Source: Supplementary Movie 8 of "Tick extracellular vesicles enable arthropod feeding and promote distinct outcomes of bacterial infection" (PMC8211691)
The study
The authors collect extracellular vesicles (small membrane-bound particles released by cells) from tick cell lines, salivary glands and saliva, and test what they do to mammalian immune cells, tick feeding and bacterial infection in mice.

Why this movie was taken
It is part of the basic description of the vesicle preparations. Salivary glands were dissected from partially fed adult female Ixodes scapularis ticks and cultured for 24 h at 34 °C in vesicle-free medium. The medium was cleared by centrifugation, passed through a 0.22 µm filter and ultracentrifuged, and the pellet was resuspended in PBS. The movie is a nanoparticle tracking analysis recording (NanoSight LM10 or NS300; which one is not stated) of this suspension. There are no cells or tissue in view. In this method particles in liquid are seen by the light they scatter, and their movement is tracked to estimate size; no fluorescent marker is mentioned. Single greyscale panel, no genetic or infection treatment. Frame interval, duration and scale are not given.

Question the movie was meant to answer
What are the concentration and size distribution of particles in this salivary gland preparation?

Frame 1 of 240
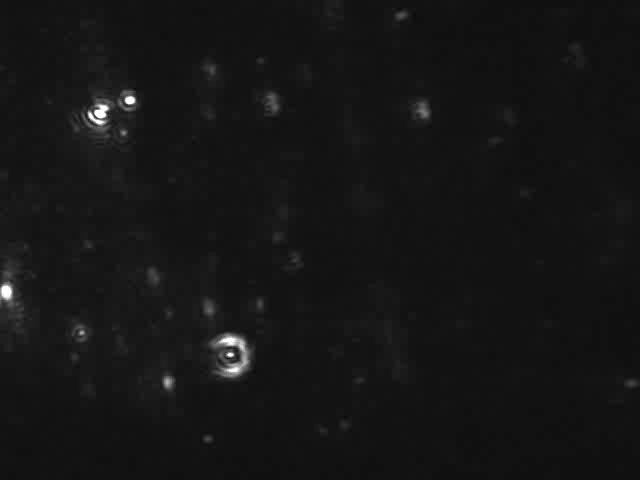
The suspension holds particles shed by salivary glands of partially fed female Ixodes scapularis, now free of the cells that made them. In cells generally, exosomes form inside multivesicular endosomes and are released when these fuse with the plasma membrane, while microvesicles bud directly from the surface. In a feeding tick, such vesicles could carry proteins and RNA in saliva to host skin and immune cells. This recording does not test that function; it asks how many particles the glands yielded and how large they are. Water molecules jostle each particle, and smaller ones diffuse faster, so tracking their random steps gives hydrodynamic diameter.

At the start the preparation is dilute and mixed: a few dozen scatterers are visible, most faint, with a handful very bright and ringed. Scattering rises steeply with size, so the bright ones are probably larger vesicles or aggregates formed after the 0.22 µm filtration, perhaps during pelleting; ring width reflects focus and diffraction, not a membrane. Two bright particles and a dimmer one lie close together, but one frame cannot show whether they are joined or merely neighbours. Nor can scatter distinguish vesicles from protein aggregates or lipoprotein-like particles. Motion is still to be seen.

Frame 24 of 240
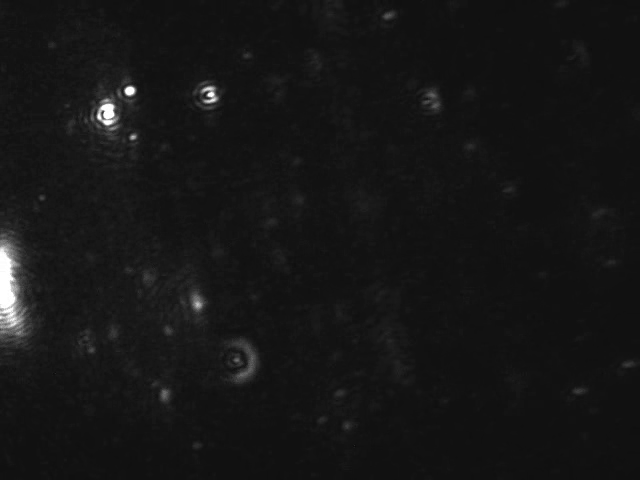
The particles are diffusing: thermal collisions with water push each one on its own path, and no vesicle is propelling itself. Scatterers far apart shift by small amounts in different directions, so shared flow is weak over this interval, which suits sizing from random steps. In the bright trio, the two brightest particles draw closer by about a third and then separate again while the dim one shifts around them. They are therefore probably neighbours rather than a rigid aggregate, although a projected view cannot exclude a loose tether.

One faint particle beside the trio becomes bright and ringed, and may be moving into the observed layer. The large-ringed one behaves differently: it nearly vanishes for single frames, comes straight back in the same place with the same ring width, and returns dimmer as the interval goes on. Travel through the focal plane would be slower and should change the ring, so an irregular particle tumbling is more likely. Brightness is thus a weaker guide to size than my first note implied. The flickering scatterer near the large ring may be tumbling too. The glare at the edge swells and shrinks repeatedly, perhaps from a large aggregate, and could hide small vesicles nearby.

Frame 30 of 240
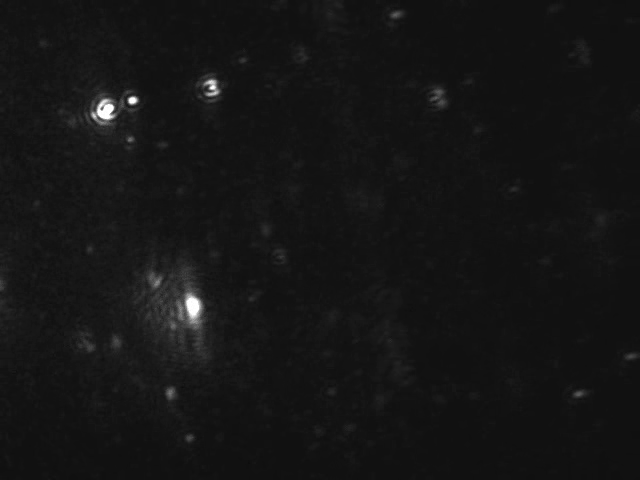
The particles keep diffusing, and several of the strongest scatterers are probably also tumbling. The large-ringed one dims, returns in the same place with a similar ring, then vanishes again, while the bright ringed particle beside the trio almost disappears for one frame and recovers after only a small shift. The unchanged ring again favours rotation of an irregular body over travel in depth. A round vesicle would scatter steadily, and very small particles usually rotate too fast to flicker, so these may be aggregates of several hundred nanometres.

The edge glare shrinks and is nearly gone, as if its source turned or drifted out of view, while the flickering scatterer flares. In the trio, the smaller bright particle swings partly around its neighbour, which argues against a bond fixed in orientation. Most faint particles only jitter; blinking could shorten tracks and make sizing noisier.

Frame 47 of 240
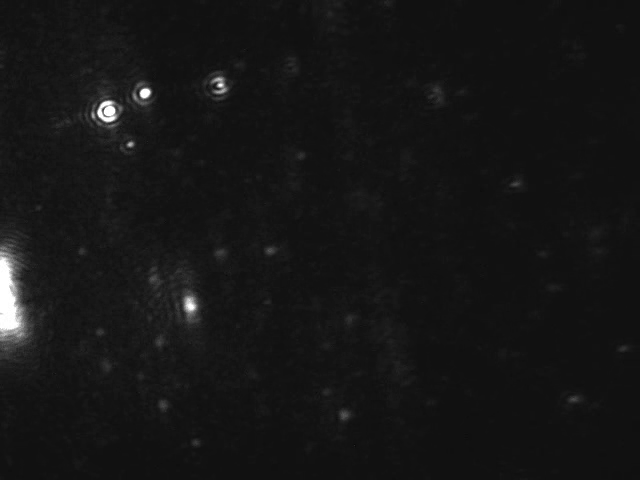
The vesicle suspension remains in thermal motion, and its membership in the observed layer keeps changing: a scatterer barely visible earlier brightens low in the field and persists, while one at the upper edge is lost. The number visible is therefore a turning-over sample, which is why concentration is averaged over many frames. Not every disappearance is a departure. The faint broad ring that shows briefly below the flickering scatterer, around frame 41, sits where the large-ringed particle was and is probably that same body, still tumbling.

The edge glare returns repeatedly in one place, so its source had not left as I suggested; a large, irregular aggregate that turns at the border fits better. The flickering scatterer blinks out of step with it, which argues against a fluctuating laser. That scatterer shifts little now, but since the start it has crept sideways by about half the large ring's width, so it is free and slow rather than stuck to the chamber glass. A dim neighbour lies to its upper left, and the gap between them is shrinking. The trio's two brightest particles move apart early and stay farther apart, further supporting independent neighbours.

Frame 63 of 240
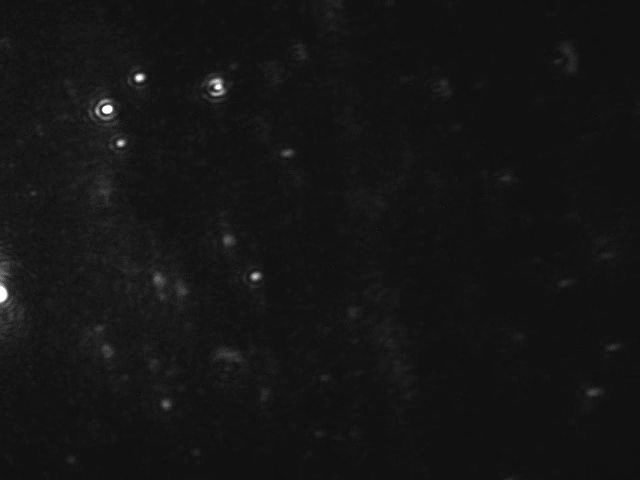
The flickering scatterer and its dim neighbour diffuse toward each other: their gap closes by roughly 40%, mostly because the flickerer creeps steadily in one direction while the neighbour stays nearly still. The flickerer blinks strongly on the way and almost vanishes at the end, which fits a large irregular aggregate turning as it diffuses. The neighbour also varies in brightness, on its own schedule: it is brightest near the start, when the flickerer is bright too. Glare between them could still blur close images, but masking does not explain its changes.

Exchange through the observed layer continues. A fairly bright low scatterer disappears midway, and a bright ringed one appears between one frame and the next beside a spot where another was lost. Such nearby losses and arrivals could be mislinked as one long step, making a particle seem too small. Below the flickerer a broad, partial ring returns close to where the large-ringed particle was, probably the same body turning back into a scattering orientation. Net shifts still vary, but many lean the same way, so weak drift is possible. The edge body collapses to a compact spot after more flares.

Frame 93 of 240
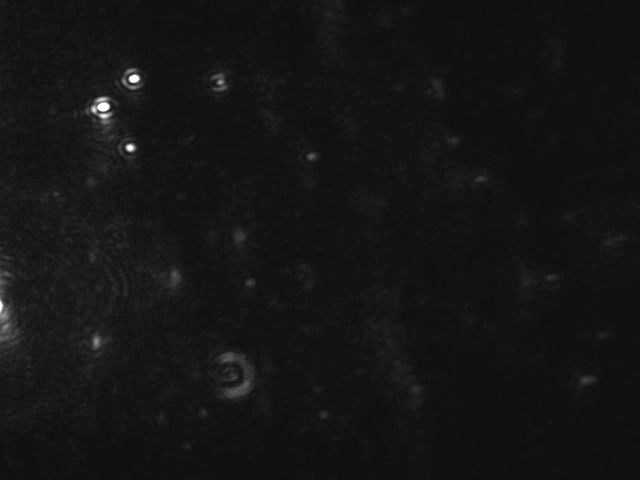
The suspension is still driven by Brownian motion, and this interval weakens the shared drift I raised. One small particle right of the trio wanders away from it while another farther out moves toward it, and the trio's dimmest member moves away from the brightest. Flow alone would not send neighbours in opposite directions, so thermal steps still dominate.

The flickering scatterer and its neighbour meet in projection: their images almost merge around frames 67–75, then part to about twice that distance. Two bodies that began far apart need no bond to do this; they may be passing at different depths, or may have touched.

Tumbling probably explains several blinkers. The large-ringed particle below them brightens, drops out and returns repeatedly at the same width and almost in place, and one of the trio's bright particles fades sharply, then recovers. Particles also cross the layer: a small one low in the field brightens, then is lost, while the newly ringed one fades, perhaps leaving focus. The edge body keeps flaring, so the count of nearby faint vesicles remains uncertain.

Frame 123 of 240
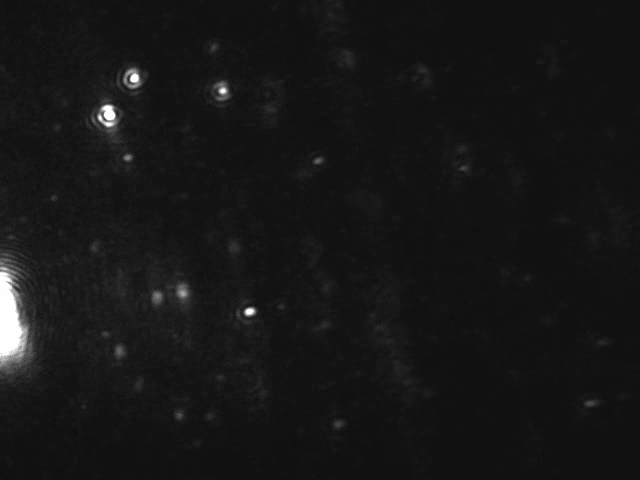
The suspended particles still take thermal steps. A weak shared drift is possible, since about two thirds of those that can be followed end displaced rightward and about as many downward, but the average shift is only about a quarter to a third of a typical individual one, and one of the trio's brightest barely moves. Any drift left in the tracks would make vesicles seem smaller than they are.

Irregular bodies probably keep tumbling. The broad ring low in the field fades, returns brighter at similar width and almost the same place, then vanishes, while the trio's small member nearly disappears, recovers and dims again. Above the ring, the ringed particle that had faded shifts downward and sharpens into a bright point with fine rings, so it may be rising into focus.

The flickering scatterer and its neighbour, seen as one smudge for a moment at the start, separate again as each is brighter in turn, and their gap widens slowly. They met only after approaching from a distance, so chance neighbours are likelier than a lasting pair, though a bond formed on contact cannot be excluded. The edge body ends in a saturating flare, hiding any vesicles beside it.

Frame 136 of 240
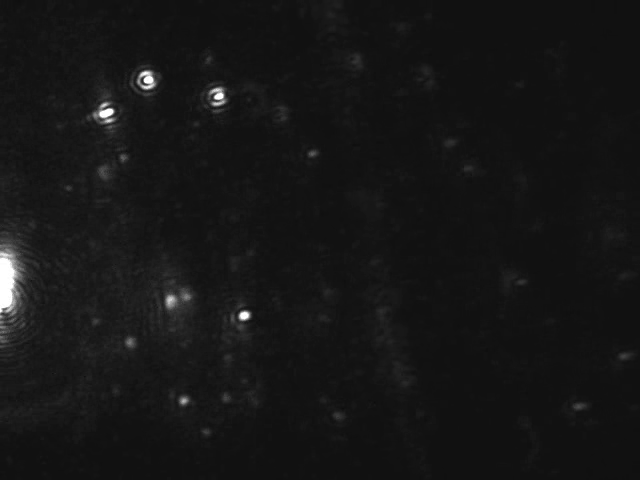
The particles keep diffusing, and their thermal steps outweigh any weak drift. Two of the three bright ringed particles move toward each other, one rightward and one leftward, while the third barely shifts; smaller scatterers also part in different directions. A common flow may remain, but it does not dominate here.

The flickering scatterer and its neighbour draw together again: their gap changes little at first, closes by over a third in a few frames, then holds. Independent vesicles passing at different depths could look like this, and so could bodies that now touch and tilt. If their images merge, tracking could count them as one.

The point I thought was rising into focus dims and recovers almost in place, so a tumbling irregular body now seems likelier. One bright ringed particle likewise nearly vanishes and returns. Below the least mobile bright particle, a faint smudge gradually becomes clearer, probably moving into the observed layer. The edge body's flare contracts but remains saturated.

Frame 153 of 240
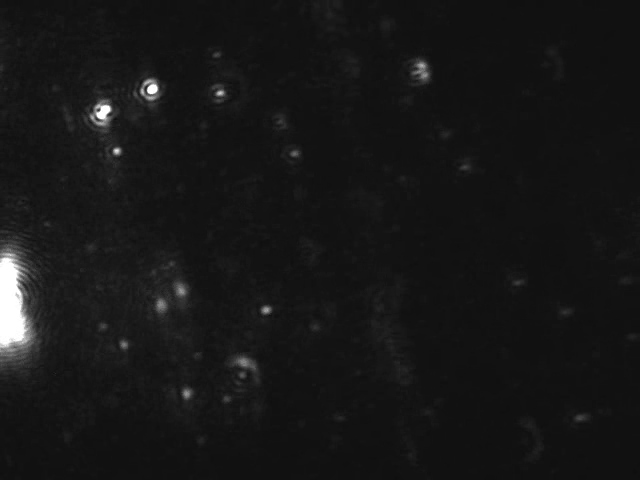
The particles still diffuse independently, with random steps outweighing any shared drift. The bright point above the low ring moves right while a small scatterer beyond the ringed group moves left by a similar distance; one flow would carry both the same way.

The flickering scatterer and its neighbour reverse their approach. After a brief closest point they part to about twice that gap, their axis rotates, and each is brighter in turn. Independent vesicles would do this. A linked pair tilting out of depth and turning could look the same over this interval alone, but these two came together from much farther apart, so I favour independence.

The broad ring low in the field returns abruptly near its old place, again favouring a lingering irregular body that turns. A right-hand scatterer brightens gradually into a mottled, ringed spot, perhaps an aggregate entering the beam. The smudge I had moving into the layer instead fades, while the point beside it sharpens. The edge body's saturated glare spreads furthest inward at the end, probably hiding more neighbouring vesicles.

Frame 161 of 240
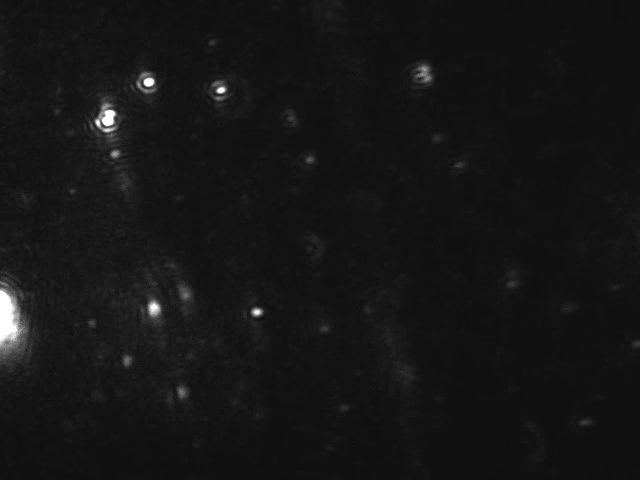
The particles keep diffusing on their own paths. Two faint scatterers below and right of the ringed group shift right, while two others farther across the field shift left. The gap between the two leftmost bright ringed particles fluctuates and ends almost unchanged. A couple of small scatterers travel about twice as far as the brightest ones, as expected if smaller vesicles diffuse faster, though eight frames cannot size them.

The flickering scatterer and its neighbour separate further, their gap growing gradually by about a third. This adds to the case for independent vesicles, although a long, flexible tether cannot be excluded.

Irregular bodies probably still tumble. The broad ring vanishes, returns in the same place, then vanishes again, and the point above it is dimmest when the ring is back, so a fluctuating beam cannot explain both. The banding below the leftmost bright particle is probably interference of scattered light, not a filament joining vesicles. The edge body's glare ends smaller, masking fewer neighbours.

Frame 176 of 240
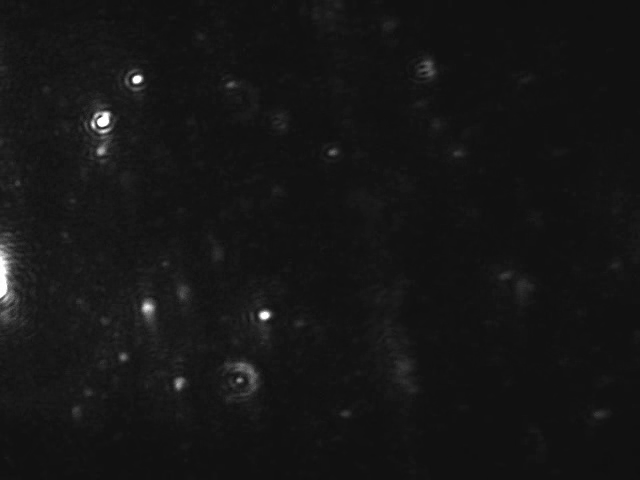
The particles keep diffusing, and the flow picture stays mixed. Two of the bright ringed particles part, one moving left and the other right, while a small scatterer beyond them travels steadily right and covers about twice the distance of either. Many particles also shift slightly upward, so weak drift may persist, but the brightest particle does not follow it.

The flickering scatterer and its neighbour widen their gap by about a third, then draw back by roughly a sixth. Since they nearly touched earlier, their distance has now varied about threefold, which leaves no room for a short, stiff bond; independent diffusion is the simpler reading. The bands between them are strongest when both scatter well, supporting interference rather than a tether.

The low broad ring returns near its old place, fades and returns again. The point above it shines both with and without the ring, so their blinking has no fixed relation, probably because each tumbles independently. The edge body's glare moves upward along the border and narrows to a sliver before partly recovering, suggesting the body moves as well as turns.

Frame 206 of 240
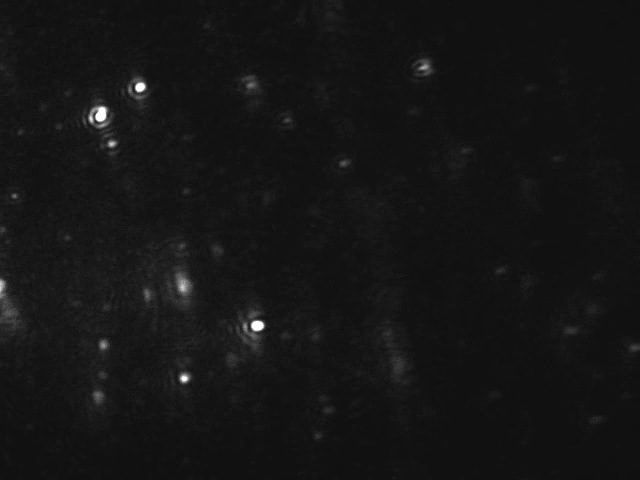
The suspension remains in Brownian motion. Two small scatterers low in the field converge sideways, one moving right and the other left, and both rise while the bright particle to their right sinks. One flow could not carry all three, so any drift stays secondary.

Tumbling still looks the best explanation for the strongest blinkers. The rightmost member of the bright ringed group creeps steadily rightward while it brightens, blurs, flares with rings and fades, probably an irregular aggregate turning. The broad ring disappears early and shows only as a faint, partial outline near frame 194, so the body is probably still there, facing a weakly scattering way.

The flickering scatterer and its neighbour trade brightness, while their gap fluctuates by about a fifth and ends almost unchanged. Free particles can linger this way, so the stable distance alone is no evidence of a link. The edge body fades, flares again, then shrinks to a compact spot. A small particle above it sharpens into a ringed point, probably approaching focus, with less glare to mask it.

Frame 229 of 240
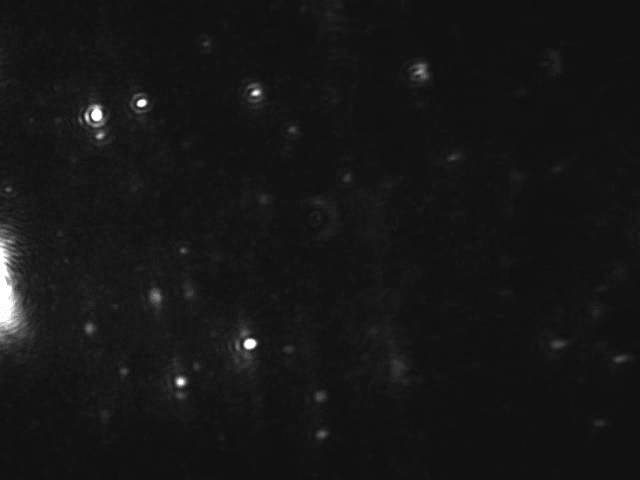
Brownian motion still governs the suspension. Well below the edge body, one scatterer rises while the one beneath it sinks and fades, probably leaving the observed layer, and the trio's small member closes on the brightest by about a quarter while the second bright particle sinks. Any shared drift therefore remains secondary.

The flickering scatterer and its neighbour both shift a little rightward as their brightness balance reverses, while their gap wanders by about 15% either way and ends slightly smaller. Moving the same way over so short a distance is expected by chance and does not show a link.

The trio's brightest member twice shows two lobes, then looks single again, as a turning doublet or irregular aggregate would. The low broad ring had not left: it returns twice, near frames 216 and 221, just below a bright point. That point is bright the first time and dim the second, so their blinking again has no fixed relation. A second faint ring blinks almost in place at mid-field, probably out of focus. The edge body nearly vanishes between flares, then saturates again, hiding vesicles beside it.

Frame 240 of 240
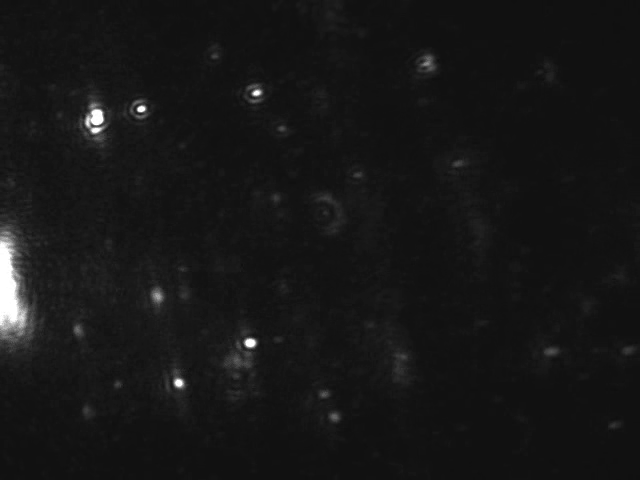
Brownian motion governs the suspension to the end. Beyond the ringed particles, one small scatterer moves left while two below it move right by similar distances, each several times farther than the trio's brightest member. Shared flow cannot explain opposite paths, and the contrast fits smaller vesicles diffusing faster.

The trio's small member closes on the brightest until their images nearly merge. They could be touching or overlapping in depth, and tracking might count them as one. The flickering scatterer and its neighbour repeatedly swap brightness as their gap narrows unevenly by about a fifth; having started much farther apart, they are probably separate particles.

The low broad ring returns in its old place for a few frames. Its outline keeps its width while the pattern inside changes from frame to frame, breaking into lobes and closing again, which is strong support for one irregular body turning. The bright point above it hardly dims, so the two are not coupled. The edge body vanishes, then flares again. Overall, the preparation looks mixed in size, probably with some aggregates, but these frames alone give neither diameters nor concentration, nor proof that every scatterer is a vesicle.

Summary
Cells in general release vesicles by fusing multivesicular endosomes with their surface or by budding, and tick salivary glands probably do the same. No cell is in view here, only the filtered, pelleted particles in PBS. Water molecules jostle each particle, and smaller ones diffuse faster, so random steps can report hydrodynamic size. No frame interval is given, so times are frame numbers.

The suspension begins with a few dozen scatterers, mostly faint and a few very bright (frame 1). Particles diffuse throughout and enter or leave the observed layer; a faint one beside the bright group becomes bright and ringed by frame 24, and a low scatterer is gone by frame 61. Neighbours often move in opposite directions (frames 93, 136 and 240), and the average drift over the whole movie stays within about a fifth of the large ring's width, so drift is secondary. Strong scatterers blink almost in place, probably as irregular aggregates tumble. One large-ringed particle, bright at frame 1, vanishes and returns near the same spot at the same width to the end (frames 41, 69, 99, 121, 164, 178, 221 and 237). A flickering scatterer and its dim neighbour, well apart at frame 1, nearly merge around frames 67–75 and then wander between close and moderately spaced. The edge body flares, shrinks and flares again (frames 47, 176 and 240).

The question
The movie answers this partly. About 45 clear particles are visible at a time, plus many fainter ones, and the number is steady, so the glands' medium yielded a countable, dilute suspension. Concentration still needs the observed volume and the dilution. The brightest tracked particles spread about half as fast, in mean squared distance, as those of middling brightness, so sizes are mixed: probably many small particles and a few large bodies. Diameters need scale, frame rate, temperature, viscosity and many tracks. In other work, tick saliva and salivary gland vesicles measured 30–200 nm by cryo-electron microscopy (PMC7378379). Blinking, merged images and glare could bias both counts and sizes. Scatter alone cannot show that the particles are vesicles.

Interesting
First, several bright bodies probably tumble: the large ring's inner pattern changes within a constant outline (frames 235–238), and the trio's brightest member shows two lobes (frames 215 and 218). Some may exceed the 0.22 µm filter, suggesting clumping after filtration, perhaps during pelleting; tracking cannot tell vesicle aggregates from large vesicles (PMC3760643). I am fairly sure of the tumbling, less of the cause. Compare the preparation before and after pelleting by cryo-electron microscopy, and test whether refiltering or size-exclusion chromatography removes the blinkers.

Second, some particles meet: the flickerer and its neighbour (frames 67–75 and 139), and the trio's small member, which nearly merges with the brightest (frame 240). The first gap shrinks about fivefold, then varies about threefold, so chance encounters explain it without a tether. Salivary proteins could still make vesicles stick on contact, but my confidence is low. Measure correlated motion over long recordings, repeat after dilution, and look for contacts by cryo-electron microscopy.

Third, faint mobile and bright slow scatterers may represent different secreted populations, such as exosomes, microvesicles or lipoproteins. I am fairly sure of the heterogeneity, unsure of identity. Separate by density gradient, then compare membrane-dye tracking, detergent sensitivity and proteomics, with blank medium as a control.

